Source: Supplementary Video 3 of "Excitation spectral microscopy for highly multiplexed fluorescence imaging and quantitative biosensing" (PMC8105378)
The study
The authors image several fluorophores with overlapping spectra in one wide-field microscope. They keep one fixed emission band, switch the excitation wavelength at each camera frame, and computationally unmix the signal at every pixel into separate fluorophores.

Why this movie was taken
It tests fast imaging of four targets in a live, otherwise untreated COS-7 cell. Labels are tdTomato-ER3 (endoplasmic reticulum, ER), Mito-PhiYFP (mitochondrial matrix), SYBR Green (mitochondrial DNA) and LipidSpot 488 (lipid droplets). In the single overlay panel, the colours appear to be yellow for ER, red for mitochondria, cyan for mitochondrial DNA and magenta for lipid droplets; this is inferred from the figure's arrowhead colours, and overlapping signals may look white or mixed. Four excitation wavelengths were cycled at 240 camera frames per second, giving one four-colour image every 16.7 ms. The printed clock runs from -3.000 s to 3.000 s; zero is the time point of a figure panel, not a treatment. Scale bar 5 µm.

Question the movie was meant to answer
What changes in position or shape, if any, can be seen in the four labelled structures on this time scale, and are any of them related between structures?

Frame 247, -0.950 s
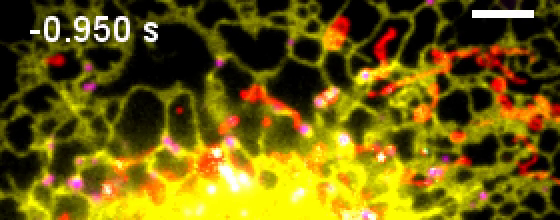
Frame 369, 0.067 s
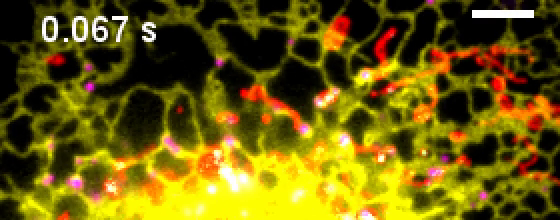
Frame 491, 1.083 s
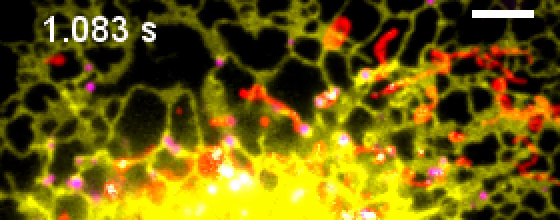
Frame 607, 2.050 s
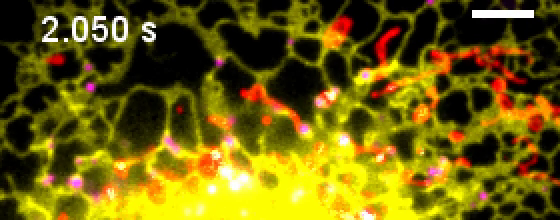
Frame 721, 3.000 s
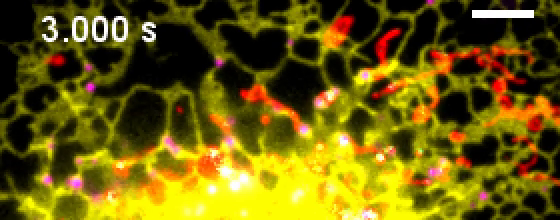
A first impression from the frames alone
A droplet steps about 0.3 micrometres as ER signal doubles at its landing site. Frames: after more than 3 s of stillness the droplet moves within about 0.1 s, and tdTomato-ER3 at the destination rises in about the same interval and stays high. Inference: a snapping ER tubule carrying the droplet, or a droplet pulling ER, both fit. The stop at the cluster without fusion suggests capture. This is the strongest candidate for ER-droplet coupling in the movie.

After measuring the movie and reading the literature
Lipid droplet jumps as nearby ER shifts
In one live monkey kidney cell, a fat droplet that had been still for over three seconds jumped a quarter of a micrometre in about a twentieth of a second, while a neighbouring piece of endoplasmic reticulum shifted towards it and then kept brightening around it for another second or two.

What cannot be settled here comes first: with one event, mixed display colours, no depth and no perturbation, cause is untested.

Lipid droplets grow from and often stay attached to the ER, so a droplet that moves may be carried by ER or may pull it. In this cell one small droplet at the edge of an ER opening stays within about 0.23 px for more than 3 s, then shifts 0.26 µm around 0.377 s, mostly within three images, and stays. Drift, focus change and repeated images are excluded. The largest local ER rise in 69 windows across the movie is at this place and time (88, against 64 elsewhere). The first reader's observation is confirmed.

Two details change it. The ER gain has two phases: about x1.7 within 0.1-0.2 s, then a slow rise to x2.1 that also fills the place the droplet left. And part of the fast phase is displacement: an ER strand vanishes 0.5 µm to the side as ER appears nearer the droplet, so the two converge. The droplet stops about 1 µm from the cluster, so capture by it is not supported.

Which moves first is not resolved. Averaged over the gain area ER lags by 36 ms, but at the ER edge only 5-16 ms and at the vanishing strand 13-23 ms, about one image or less; longer lags lie where the droplet itself lands and unmixing may suppress ER. In Video 4 ER changes 0.15-0.17 s before the droplet shifts. Both count against a droplet-first account, which I withdraw. Converging motion still disfavours ER rigidly carrying the droplet.

Crosstalk does not explain the gain: the bright droplet sits on low ER signal beforehand, and the vacated site gains green as it loses blue. Red saturates at the landing site, so a mitochondrial role is open, and no donor for the slow ER gain is visible.

Inference: droplet and ER strand are physically coupled, directly or through the cytoskeleton (60%). One of three other movies measured has a comparable event (Video 4); Video 2 has no step and Video 1 is not interpretable.

The source paper reports a different droplet fusion with ER retraction in this movie, and about 0.1 s ER-driven droplet steps in Video 4. Its supplement shows nothing further of this experiment. The kind is known; this instance, without fusion and with slow ER gathering, is not described there or in the papers opened.

Decisive test: unmixed raw channels, many steps, z-sections, microtubules labelled or removed.

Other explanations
1. Droplet pulled by a motor or released from a tether, ER passively filling the space (20%). For: landing pixels lag 46 ms; vacated source fills slowly. Against: the ER strand shifts within about one image.
2. A shared third cause such as a cytoskeletal or mitochondrial shift or local z-tilt, without direct contact (15%). For: red saturates near 250 at landing, so mitochondria cannot be separated there; the slow ER gain has no visible donor within 25 px. Against: no drift; the mitochondrion at x424 shows no lasting step at 0.38 s.
3. LipidSpot crosstalk into ER or codec bleeding (<5% for the ER gain). Against: green is low on the bright droplet before the step (34, ring 65); the vacated source gains green while losing blue. But over-subtraction of ER under a bright droplet could delay green at the landing site, so crosstalk CAN explain part of the lag.
4. mtDNA instead of ER (<5%): would raise blue equally; not seen.
5. Chance coincidence (<5%).
6. Capture by the droplet cluster: not supported; it stops about 1 µm away.

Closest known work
Nearest: PMC8105378 (the source, opened). Same: labels, cell type, fast droplet steps linked to ER. Differs: no fusion here; ER gathers instead of retracting; slow 1-2 s ER fill. Only this instance and its slow fill are left as new.
PMC8355327 (opened, keyword passages): active ER tubule movement and signs of uneven tension and organelle contacts; no droplet-step timing in the passages read.
PMC8067576 (opened, keyword passages): review, droplet movement Brownian or motor-driven; no ER-synchronised step in the passages read.
PMC7173978 (opened, keyword passages): ER shape along microtubules controls dispersion of associated droplets; no fast steps in the passages read.
PMC8316374 (abstract only): ER tethering lowers endolysosome motility; other organelle.

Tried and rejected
Withdrawn after checking: 'droplet moves first, ER follows by 36 ms' as a general order. The lag shrinks to 5-23 ms, under or about one image, at the ER edge and the lost strand, and in Video 4 ER changes first: tip 0.205 s and upper segment 0.229 s, against droplet x at 0.377 s and brightness at 0.288 ± 0.047 s.
Rejected: drift, focus, repeated images, mtDNA, crosstalk as the source of the ER gain. A coordinated mitochondrial jump at x424: step score 2.3 px at 0.38 s, but it wobbles throughout.
Weak or failed: of 53 blue spots screened none other had a lasting step with an ER gain like 92 (the next among spots scoring over 1.7 px was 66, a 1.73 px score at x110, y188), but many are dim and wobbling. Red fits for the lost strand failed. No ER donor found for the slow gain. Scripts failed in checks.

